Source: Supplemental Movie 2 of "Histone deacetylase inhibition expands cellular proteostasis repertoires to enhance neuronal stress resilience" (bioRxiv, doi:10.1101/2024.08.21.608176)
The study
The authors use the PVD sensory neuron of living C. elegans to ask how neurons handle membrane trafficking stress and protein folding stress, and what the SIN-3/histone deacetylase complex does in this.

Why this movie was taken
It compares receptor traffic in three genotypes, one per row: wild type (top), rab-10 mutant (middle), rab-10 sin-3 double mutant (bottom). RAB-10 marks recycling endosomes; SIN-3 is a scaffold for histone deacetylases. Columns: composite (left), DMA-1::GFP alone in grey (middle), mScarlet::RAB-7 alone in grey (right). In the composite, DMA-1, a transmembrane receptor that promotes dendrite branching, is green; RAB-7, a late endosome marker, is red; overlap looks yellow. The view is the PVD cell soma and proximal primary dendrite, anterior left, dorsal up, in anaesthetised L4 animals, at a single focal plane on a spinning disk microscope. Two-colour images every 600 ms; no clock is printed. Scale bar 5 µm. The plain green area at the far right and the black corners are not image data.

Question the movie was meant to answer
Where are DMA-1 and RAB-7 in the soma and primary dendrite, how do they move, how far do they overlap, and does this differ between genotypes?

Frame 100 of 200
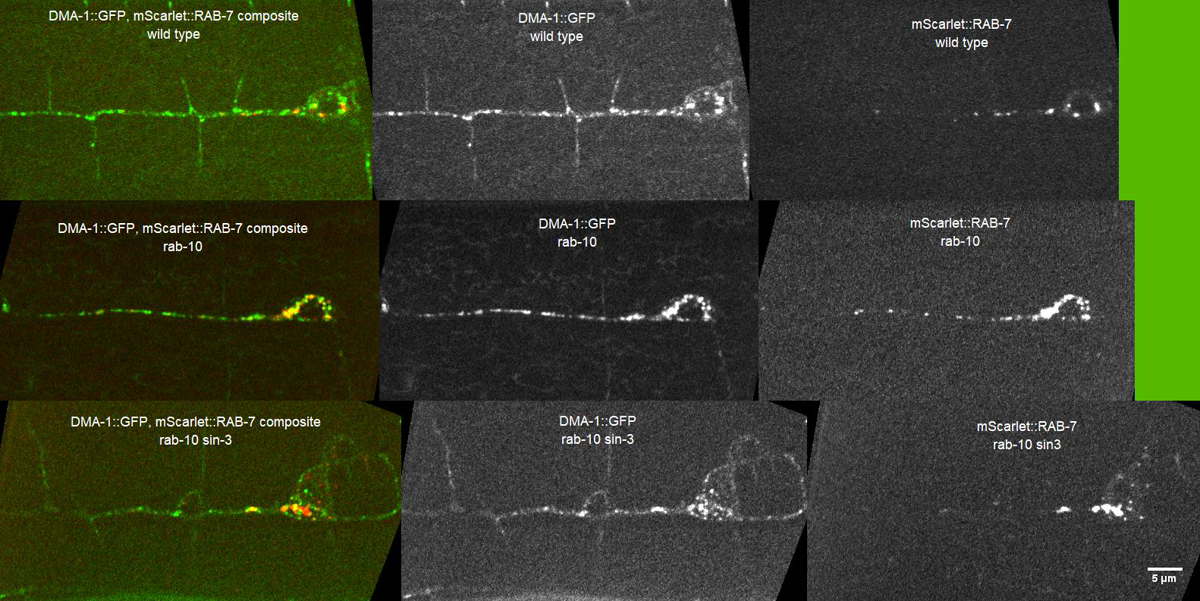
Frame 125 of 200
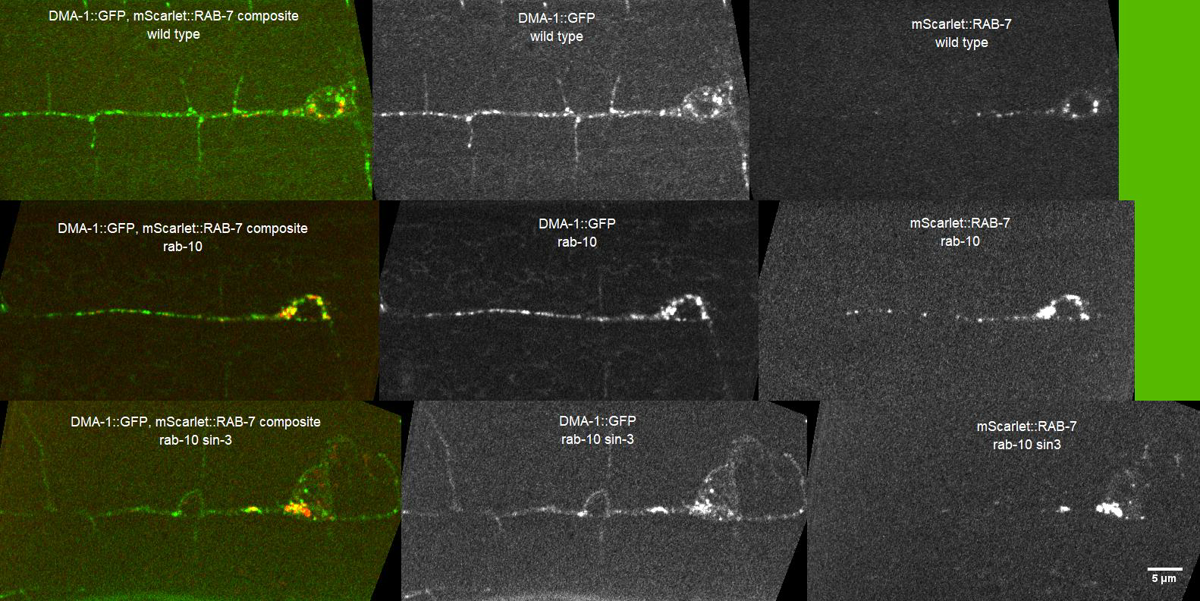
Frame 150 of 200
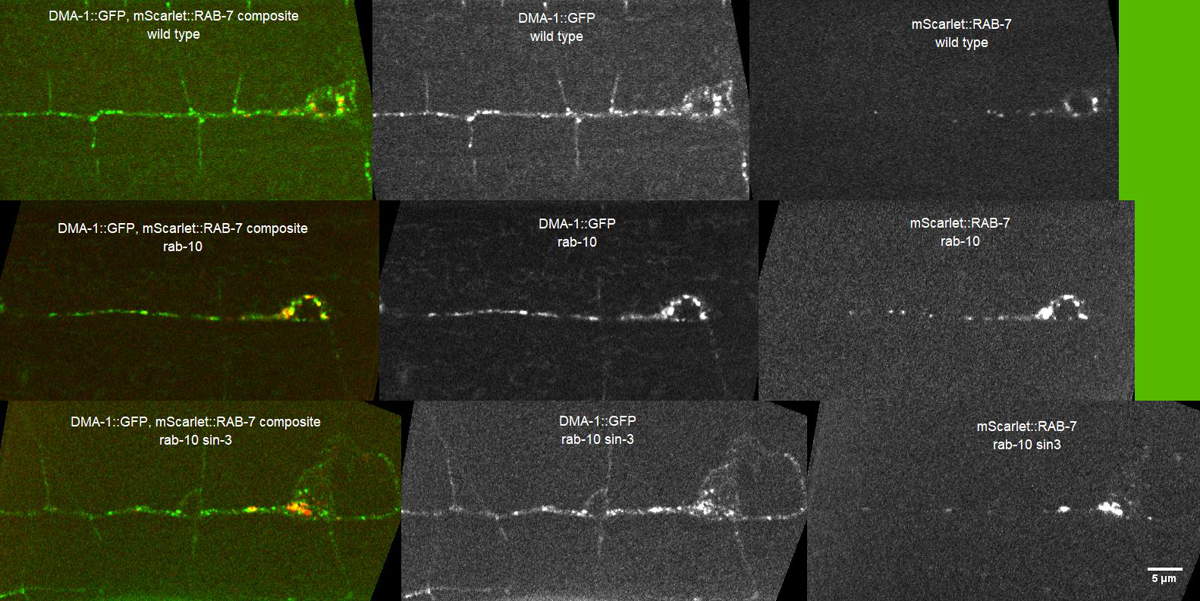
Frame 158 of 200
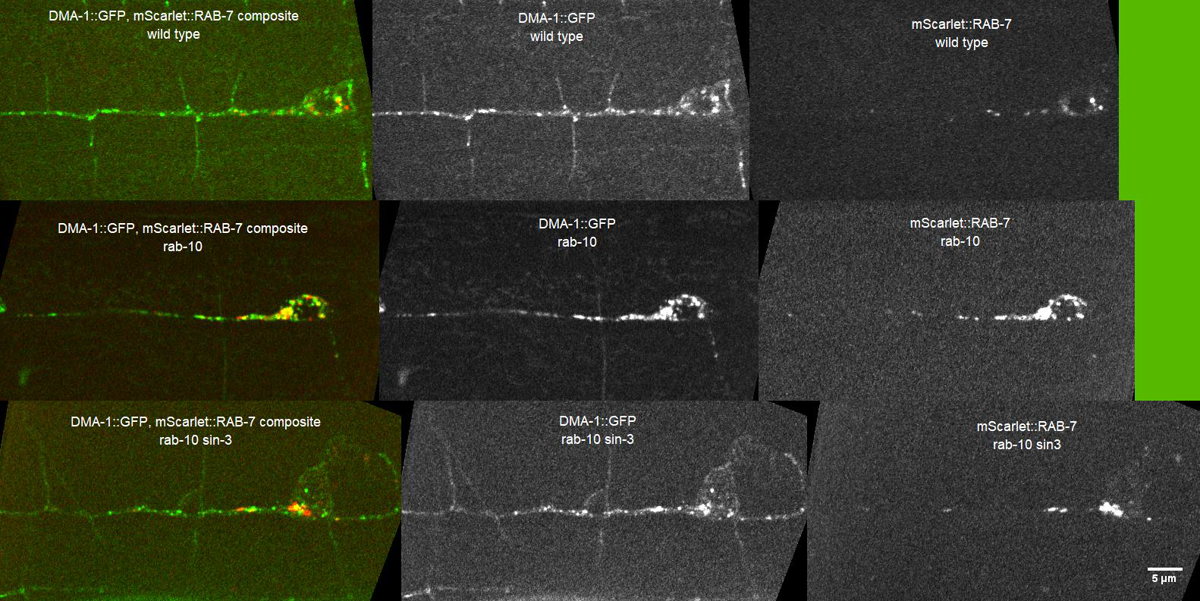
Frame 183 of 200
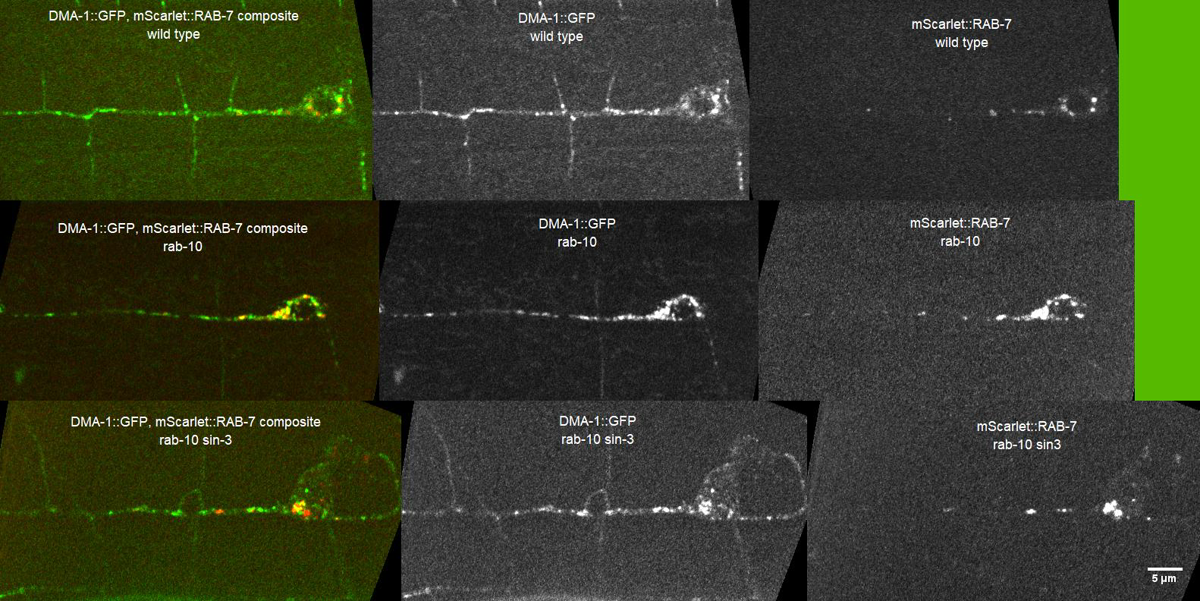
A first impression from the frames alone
A RAB-7-rich, DMA-1-poor late endosome docks at a DMA-1-rich site, stays about 40 s, then a similar body leaves without the receptor. Seen: a RAB-7 body reaches a stationary body near frame 87 and the two look like one compact spot. From about frame 155 this spot lengthens and splits, and by frame 183 the leading part is RAB-7-rich with little DMA-1 while receptor stays with the trailing part. Established: late endosomes can fuse fully, fuse transiently or tether. Inference: the two compartments kept different cargo through a long contact, so yellow overlap here reflects docking more than receptor entering a late endosome. This could inflate overlap scores at the dendrite's base.

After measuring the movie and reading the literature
Late endosome pauses at receptor site, leaves receptor-poor
In one worm neuron, a degradation-bound compartment stopped for about 37 seconds on a receptor-rich spot, looked merged with it, and moved off with little receptor, whereas another such compartment seen earlier left the same spot clearly carrying receptor.

Late endosomes carry membrane proteins to degradation, and the source paper reads overlap of the dendrite receptor DMA-1 with RAB-7 as receptor misrouted into them. The first reader saw one encounter, in the rab-10 sin-3 double mutant, that seemed to say otherwise.

What cannot be tested comes first. The movie has one plane and clipped pixels, so contact, depth, tethering and fusion are out of reach. One test went against us: RAB-7 and DMA-1 positions shift against each other during the stay, but a control cluster at the soma base shifts by a similar amount.

The encounter itself is real, in 1 event in 1 neuron. A RAB-7 body leaves the soma cluster, reaches a DMA-1-rich site by frame 92, stays to about frame 153 (37 s), then moves 3.5 µm outward and stops. Drift is small and no frames repeat. The body carried 1824 units of DMA-1 on arrival and 1505 on departure, with RAB-7 of 5432 and 5823. A different background lowers the arriving DMA-1 to about 600, so a gain of up to about 900, or 6% of the site's receptor, is possible. The site's DMA-1 stayed within about one standard deviation. Full, even mixing followed by splitting should have removed about 8500 units.

The best reading is a stop beside the receptor site without receptor mixing (0.6). RAB-7 does not balance: the site lost 41% after the visit without a clear gain by the body. A resident RAB-7 body leaving, focus change, or exchange of RAB-7 during a brief fusion would each fit, so kiss-and-run stays open.

The wider claim fails on the count. Two RAB-7 bodies were seen to leave this site outward. The earlier one (frames 41-47) carried DMA-1 at a ratio near 0.9. It shows that the method sees receptor in a moving RAB-7 body, and equally that some yellow here is receptor travelling with RAB-7. In the wild-type row one possible repeat keeps level DMA-1, but about half of the RAB-7 stays. The rab-10 row is too crowded. Movies 1 and 3 use other Rabs.

Local Pearson at the dendrite base was 0.55, 0.67 and 0.45 before, during and after; over soma plus dendrite the dwell added about 0.02. Nothing here threatens Fig 1g.

The paper neither describes nor plots the event. Docking, dwell and departure of endosomes are known, nearest in C. elegans intestine. What is new is one measured case in a PVD dendrite.

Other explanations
(1) Kiss-and-run, or fusion with re-sorting that holds receptor back: not excluded, and the site's RAB-7 loss could fit; but soma RAB-7 also fell about 20% (f100-160), and masked fits show no RAB-7 gain by the body. 0.2. (2) Exchange of bodies: a resident RAB-7 body left and the arriving one stayed or merged. Two resident RAB-7 puncta existed (x about 248 and 256), and clipping prevents following each. 0.12. (3) Full fusion, even mixing, fission: with 51% of the RAB-7 leaving, about 8500 of the DMA-1 units would be expected to leave; about 1500 did (assumes both partition alike). 0.04. (4) Artefact (drift, channel lag, splicing): drift is small and the body stays receptor-poor while stationary at f170-200. 0.04. Different depths without touching is counted in the best explanation.

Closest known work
Nearest: PMC9359993 (opened at passages): kiss-and-run of Rab5 and Rab11 vesicles on SNX1 sorting endosomes in C. elegans intestine and HeLa cells, with residence times in 7 s steps in worm. Same: docking, dwell, departure, live, in worm. Differs: cargo flow is inferred there; here a RAB-7 body, a neuron, and no detectable receptor transfer. PMC5026700 (opened at passages): kissing and fusion of late endosomes with lysosomes, NRK cells, with lumenal exchange. PMC8186482 (opened at passages): tethering, pores and untethering, HeLa cells. PMC10035078 (opened at passages): RAB7 late endosomes move both ways in dendrites. PMC4578882, PMC4669152 (abstract openings only): RAB-10 in PVD. Left as new: one measured 37 s RAB-7 dwell at a DMA-1 site in PVD with little receptor carried off.

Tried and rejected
First crops missed the dendrite. 'Leaves without the receptor' as an absolute: rejected, net DMA-1 about 1500 stays with the body (mScarlet bleed-through not measured). Colour-centroid shift as proof of separate bodies: dropped after its control moved too. Wild-type row as a clean repeat: dropped, about half the RAB-7 stays. Bleach correction from soma RAB-7: dropped, the soma fell stepwise while the departed body did not fade over f161-200. Overlap inflation, Pearson per frame: dendrite base 0.55 before, 0.67 in dwell, 0.45 after; soma plus dendrite 0.535, 0.543, 0.474; the same with the base masked out 0.535, 0.522, 0.481. The effect is local, about 0.02 on the larger area.

